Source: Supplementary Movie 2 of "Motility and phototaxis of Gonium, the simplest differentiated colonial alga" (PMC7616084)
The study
The authors combine experiment, theory and computation to ask how the flat, 16-cell green alga Gonium pectorale swims and steers relative to light. Each cell has two flagella; colonies have 4 central and 12 peripheral cells and a body radius of roughly 20 µm.

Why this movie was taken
It is part of the description of swimming without a phototactic cue. Many colonies swim in a sealed chamber made of two glass slides, on an inverted microscope with a high-speed video camera, under red light from above, which does not trigger phototaxis. No blue light is used. It is a single panel, with x and y axes in µm (field about 1,600 by 1,700 µm); only the projection of the motion in the plane of view is seen. Colours are not fluorescence: each coloured line is the path of one colony, reconstructed by a tracking algorithm and overlaid on the image. No clock is printed, and the frame interval is not stated in the text available.

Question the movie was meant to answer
What paths do freely swimming colonies follow when there is no directional light cue, and how do the paths compare between colonies?

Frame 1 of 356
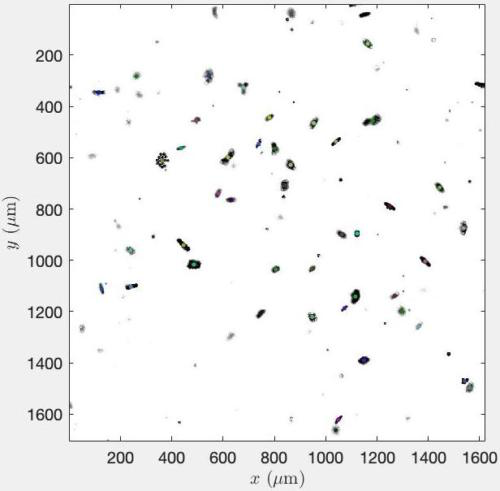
Each Gonium colony is a flat plate of up to 16 cells, and its two jobs, moving forward and spinning, are shared between cell types. From other work, the four central cells beat their flagella in a breaststroke that drives the plate along the axis perpendicular to its face. The twelve peripheral cells beat at an angle to the plate: the larger, in-plane part of the stroke spins it about that axis, and the out-of-plane part adds thrust (PMC7616094). Any imbalance among the peripheral flagella should bend the path into a helix. Peripheral cells also steer toward light by changing their beat as their eyespots sweep past it, but red light does not trigger this response, so the movie probes the swimming that flagella produce without a steering signal.

At this moment the colonies are scattered through the chamber with no shared heading. Many appear as narrow bars or ellipses, plates seen edge-on or tilted, so their swimming axes lie largely in the plane of view. One is face-on, its separate cells resolved as a rosette, and is probably oriented along the line of sight. Colonies also differ in size: one shows only three or four cells in a Y, an incomplete colony or fragment whose few flagella can hardly be balanced, and the smallest dots may be single cells. Tracks have barely begun, so speed and path shape cannot yet be read.

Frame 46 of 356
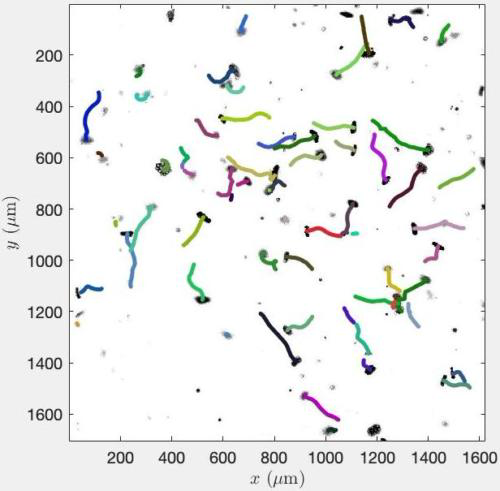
The colonies are now swimming steadily, each on its own heading, as expected of flagella driving them without a light cue. Many plates ride edge-on and crosswise at the tips of their tracks, so they travel roughly perpendicular to their faces, supporting the earlier reading that thrust acts along the colony's axis. One of the longest paths covers about 240 µm, roughly six body diameters, in similar steps throughout, so its net propulsion looks nearly constant.

Other paths bend gently or form shallow S-shapes. These could be the projection of helices, with uneven peripheral beating tilting the spinning plate, but many are too short to separate a repeating helix from a random turn. The rosette did not simply hold its axis along the line of sight: it tilted toward edge-on, curled through a small arc, and came back face-on less than 40 µm from where it started. Its axis is probably being swung round while it swims partly in depth, so a small net displacement need not mean a weak swimmer, and some tracks end simply because tracking is lost. Where paths converge, crossings at different depths cannot be told from collisions.

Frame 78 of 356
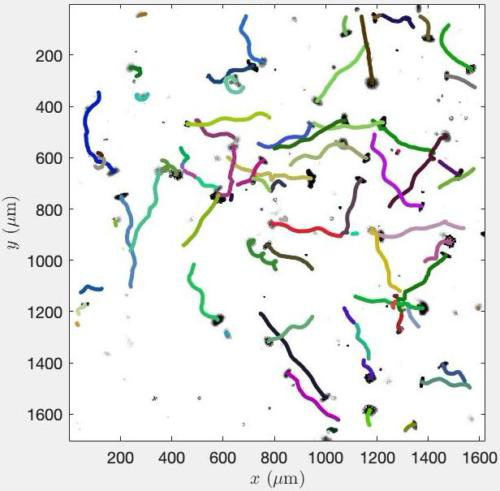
The colonies now trace repeated bends as well as overall headings, which strengthens the helix reading: probably each plate rotates while uneven peripheral thrust keeps tilting its swimming axis, so a sideways bend reverses as the colony turns. Several paths sway to alternate sides over roughly 100 µm, whereas others stay nearly straight, suggesting better balanced flagella. The group of only three or four cells has drawn an almost closed loop; with so few flagella its thrust is probably strongly lopsided, though a wide helix seen nearly along its axis would look similar.

One colony links orientation to apparent speed. It began edge-on and advancing, then turned face-on into a resolved rosette as its in-plane progress nearly stopped. It has probably swung toward the line of sight rather than stopped beating. The earlier rosette has since moved about 50 µm and turned nearly edge-on around frame 65 as it did so, so its axis keeps swinging.

Two colonies that met went on along their previous headings, though one appears to have received a new track, so path length understates persistence.

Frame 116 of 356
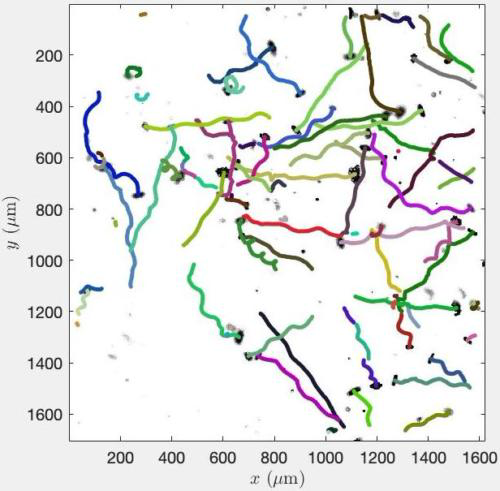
The colonies keep swimming without a shared direction, but each one's heading is less fixed than its path first suggested. One of the straightest swimmers made a smooth turn of about 70° over roughly 100 µm and kept going, so its flagella kept up their thrust. It blurred before and through the turn, so its axis or depth was probably changing too. The turn did not reverse like the side-to-side sway, so it may reflect a temporary beat imbalance, flow from a wall or nearby colonies, or part of a broader helix. This corrects my earlier link between straight paths and balanced flagella: balance may change with time.

Another plate advanced edge-on at a steady pace for about 150 µm, then tilted until its cells were resolved. It slowed only slightly in-plane, so it has probably only begun to swing out of the plane.

A second out-of-focus colony has drawn a nearly closed loop about 50 µm wide, fitting either a helix seen along its axis or tight circling. Two colonies whose paths crossed separated and swam on.

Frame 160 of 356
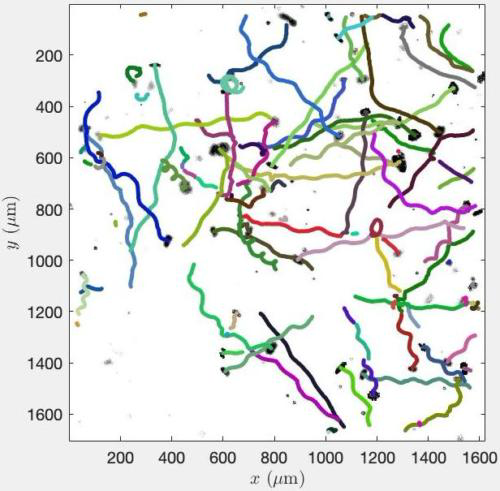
The flagella can swing a colony through a tight turn and then return it to ordinary forward swimming. One small, faint colony had approached along a fairly straight path and then all but stalled for about 30 frames. It drew a closed loop roughly 30 by 55 µm, complete by about frame 135, then left obliquely, if the three successive track pieces are the same animal. Looping can thus be a passing episode, not only a colony's constant gait. A short-lived imbalance in peripheral beating could cause it, and a helix tilting past the line of sight would project similarly. Another plate had also passed directly over it during the stall, so a contact or a push from that plate's flow is possible.

Other colonies cover about 180–250 µm, while several bend smoothly to new headings. Their travel and turns point in different directions, which argues against bulk flow carrying them. A small faint colony gains only about 65 µm but sways evenly from side to side, as a regular helix would look from the side.

A large colony keeps its cells resolved yet advances about 180 µm. This corrects my earlier guess that it was swinging out of plane: visible cells can mean only a tilted plate, with much of its thrust still in the plane.

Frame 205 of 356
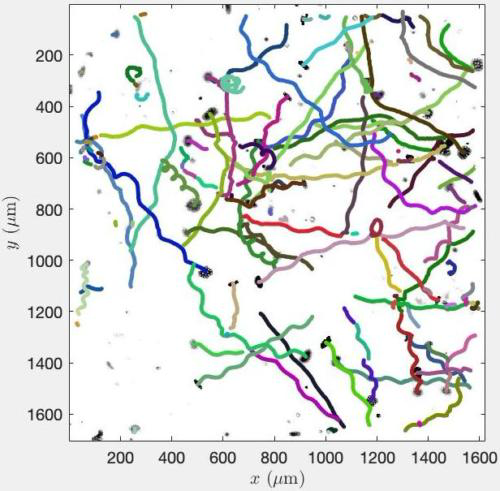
The colony that looped has gone back to sustained forward swimming, if its track pieces do belong to one animal: it advanced about 240 µm along a nearly straight path with only slight sway. A steady helix as wide as the loop should still zigzag broadly when seen from the side, so this now favours a passing disturbance of its beating or heading over a merely tilted helix.

Elsewhere, strong turning persists and shows its rhythm. The rosette seen face-on at the start has kept tracing small, tight bends and gained only about 80 µm. It was edge-on near frame 177 and is face-on again now, part of a swing that has recurred about every 50 frames, once per bend. Its swimming axis is thus being carried round repeatedly, which is what a helix predicts, and part of its progress may be hidden in depth. Another colony covered about 190 µm as its cells came in and out of resolution, as expected of a plate whose tilt varies while it swims.

Two overlapping colonies separated and one swam on, so they had not stuck together. Headings remain scattered, with no common direction emerging.

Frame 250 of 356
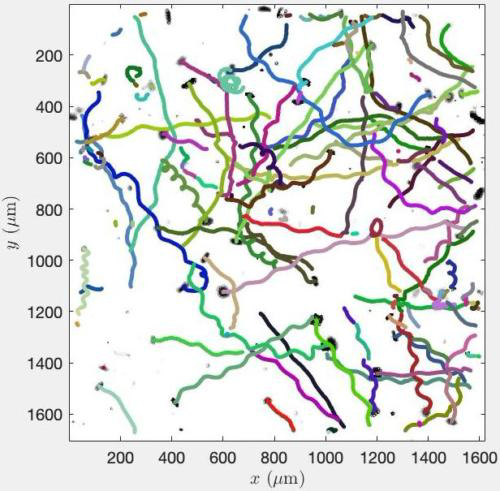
A colony can reverse much of its in-plane heading without its flagella stopping for good. One long-travelling plate had turned face-on into a rosette and barely advanced at first. It then hooked round by well over 90° and left as an edge-on plate, covering most of the roughly 130 µm late in the interval. The slow phase is probably its axis swinging past the line of sight, so part of the sharp turn may be projection; a brief beat imbalance could also contribute.

Turning acts on several scales. Another colony gradually curved onto a new heading while still covering about 220 µm. The small faint zigzagger advanced about 60 µm, keeping the even sway it has shown since before frame 100, about 40 µm and 30 frames per cycle, the clearest sign here of a repeating helix. The tightly bending colony also continued to advance, by about 80 µm.

Two pairs came close and were later apart, though a new track in one pair leaves identities uncertain. Headings remain scattered.

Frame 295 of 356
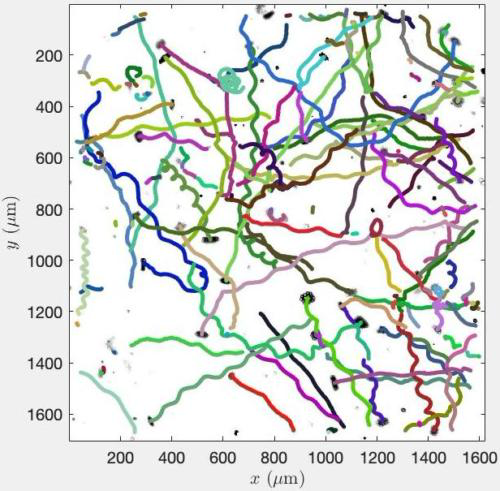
Turns and straight runs are alternating while the flagella keep delivering thrust. The plate that had hooked back now holds its new heading for about 180 µm, its cells often resolved before it becomes edge-on again, so the turn reset its course. Another plate, face-on at first, tilts edge-on, bends onto a new heading and covers about 190 µm. Both fit a temporary shift in peripheral beat balance, though rotation of a three-dimensional helix could add to the apparent turns.

Not all curving is temporary. The group of three or four cells is still going round, now on its third circuit or so at about 84 frames each, within about 80 µm and with only a slow shift of its centre. So regular a circle suggests a fixed imbalance, as expected if its few flagella push off-centre, though a wide helix seen along its axis would also fit. The faint colony keeps zigzagging evenly and gains about 75 µm, strengthening its helix reading. By contrast, several plates advance 150–170 µm with little sway. The swimmers thus share a propulsion mechanism but probably differ in how evenly its forces are balanced.

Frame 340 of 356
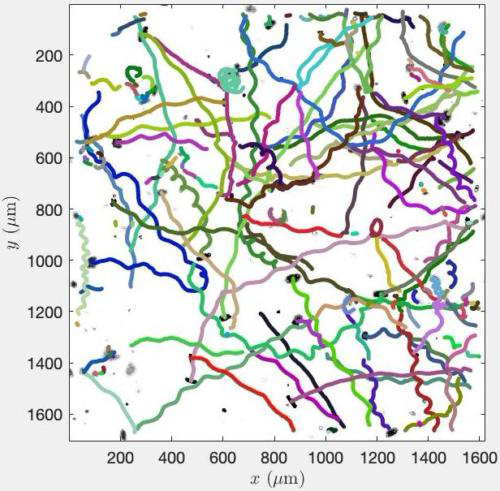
The colonies keep swimming on scattered headings, and one shows how plate orientation sets apparent speed. A near face-on rosette barely advanced at first, then tilted edge-on and covered about 80 µm, the reverse of the earlier slowing. Its flagella probably kept beating while its axis swung into the plane of view. Projection is not the whole story, though: a plate that looked edge-on for much of the interval gained only about 65 µm, while others covered 150–200 µm. It is the colony that had been making the tight bends, now on a broader curve, so more of its thrust is probably spent on sideways motion.

The zigzagging colony gained another 45 µm or so, if a break in its track joins the same animal. The group of three or four cells circled on, passing round the far rim of its coil and down the other side; it mostly retraces its own path, so the coil gains little outline although the swimmer never stops.

A small swimmer reached a plate's path well after the plate had passed, so crossed tracks need not mean encounters. Two other colonies converged and now overlap; contact and separation in depth remain indistinguishable.

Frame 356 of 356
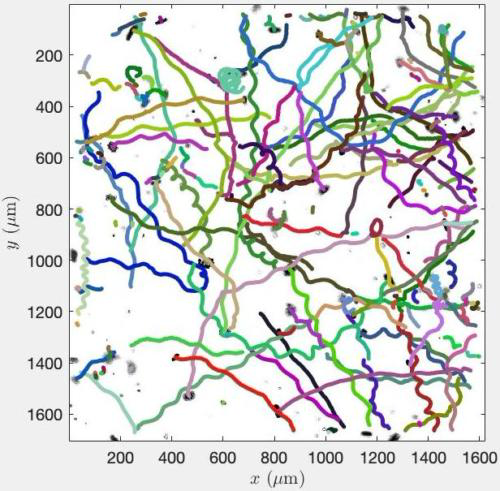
The flagella keep driving the colonies at an undiminished pace: several plates gain about 55–85 µm in this shorter interval, matching or slightly exceeding the earlier rate, so nothing suggests fatigue or settling. One plate begins edge-on, then turns into a resolved rosette as its in-plane steps shorten, again probably its axis swinging toward the line of sight while it keeps beating.

The overlapping pair appears to have separated: one plate goes on along its earlier heading, while the other, still edge-on, has gained only a little. This argues against lasting attachment. The zigzagger appears to gain about 30 µm more, though its track is now in pieces, and the group of three or four cells moves a little further round its coil, while another out-of-focus colony adds tight bends within roughly 50 µm.

By the end, the paths run from nearly straight to swaying, hooked or looped, with no single heading, as expected without a light cue. The shared machinery is probably the same, with differences in peripheral beat balance and in the number of cells, over time and between colonies, setting each path; viewing angle adds to the apparent variety.

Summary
Gonium swims as a flat plate of cells whose combined flagellar beating pushes it roughly perpendicular to its face. From other work, the in-plane part of the peripheral beat also spins the plate (PMC7616094), and uneven thrust around the rim should bend the path into a helix. The movie cannot resolve flagella, so their role here is inferred.

No clock is printed. At frame 1 the plates were scattered and variously oriented. By frame 46 most advanced steadily, often edge-on at the track tips, and by frame 78 many paths swayed from side to side. A smooth turn of about 70° had appeared by frame 116 and a closed loop by about frame 135, apparently followed by a straight run by frame 205. Another plate, face-on at frame 205, had hooked back by frame 250 and kept its new course until its track ended just before frame 350. Plates that turned face-on usually slowed in projection, probably because they swung toward the line of sight. Propulsion showed no decline: the median in-plane speed stayed at about 2.6–3.1 µm per frame.

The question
Without a directional cue, the colonies swam on scattered headings, along nearly straight, gently curved, swaying, hooked or looped paths. Any shared bias in heading was weak and changed direction during the movie. One continuous track spans about 1.25 mm, while a coiled one stayed within about 80 µm. Two swimmers give the best evidence for a helix: a small faint colony that zigzagged evenly from about frame 70, and the rosette of frame 1, which swung between face-on and edge-on about every 50 frames, once per bend of its path, until about frame 205. The movie answers partly. Frames 78, 205, 295 and 356 show the variety of paths clearly. Projection, focus depth and broken tracks prevent a firm separation of wide helices from true turns, and no true speed or helix dimensions can be measured. The differences probably reflect peripheral beat balance, but this is not shown directly.

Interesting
1. Strong turning seems brief in some colonies (loop by frame 135, hook by frame 250) but lasting in the coiled swimmer, which circled about every 84 frames to the end. That swimmer shows only three or four cells, so a fixed, lopsided set of flagella may drive it, whereas whole colonies may briefly change their beat. Another plate passed over the looping colony just before its loop, so an encounter could have triggered that one. I am sure of the contrast, moderately sure of the cell number, unsure of the causes. High-magnification tracking with flagellar imaging, and colonies cut to known cell numbers, would test it.

2. The even zigzagger repeats roughly every 40 µm and 30 frames, yet advances about a third as fast as the quickest plates. A fixed imbalance may cost it progress, though it is also small and motion in depth could hide some. I am confident of the rhythm, less of the cost. Three-dimensional tracking, plus removing selected peripheral flagella, would test it.

3. Several colonies met or overlapped, then separated without sticking. They may simply pass at different depths, or deflect each other by flow. I am unsure. Imaging in a thinner chamber, or from two angles, would distinguish these.

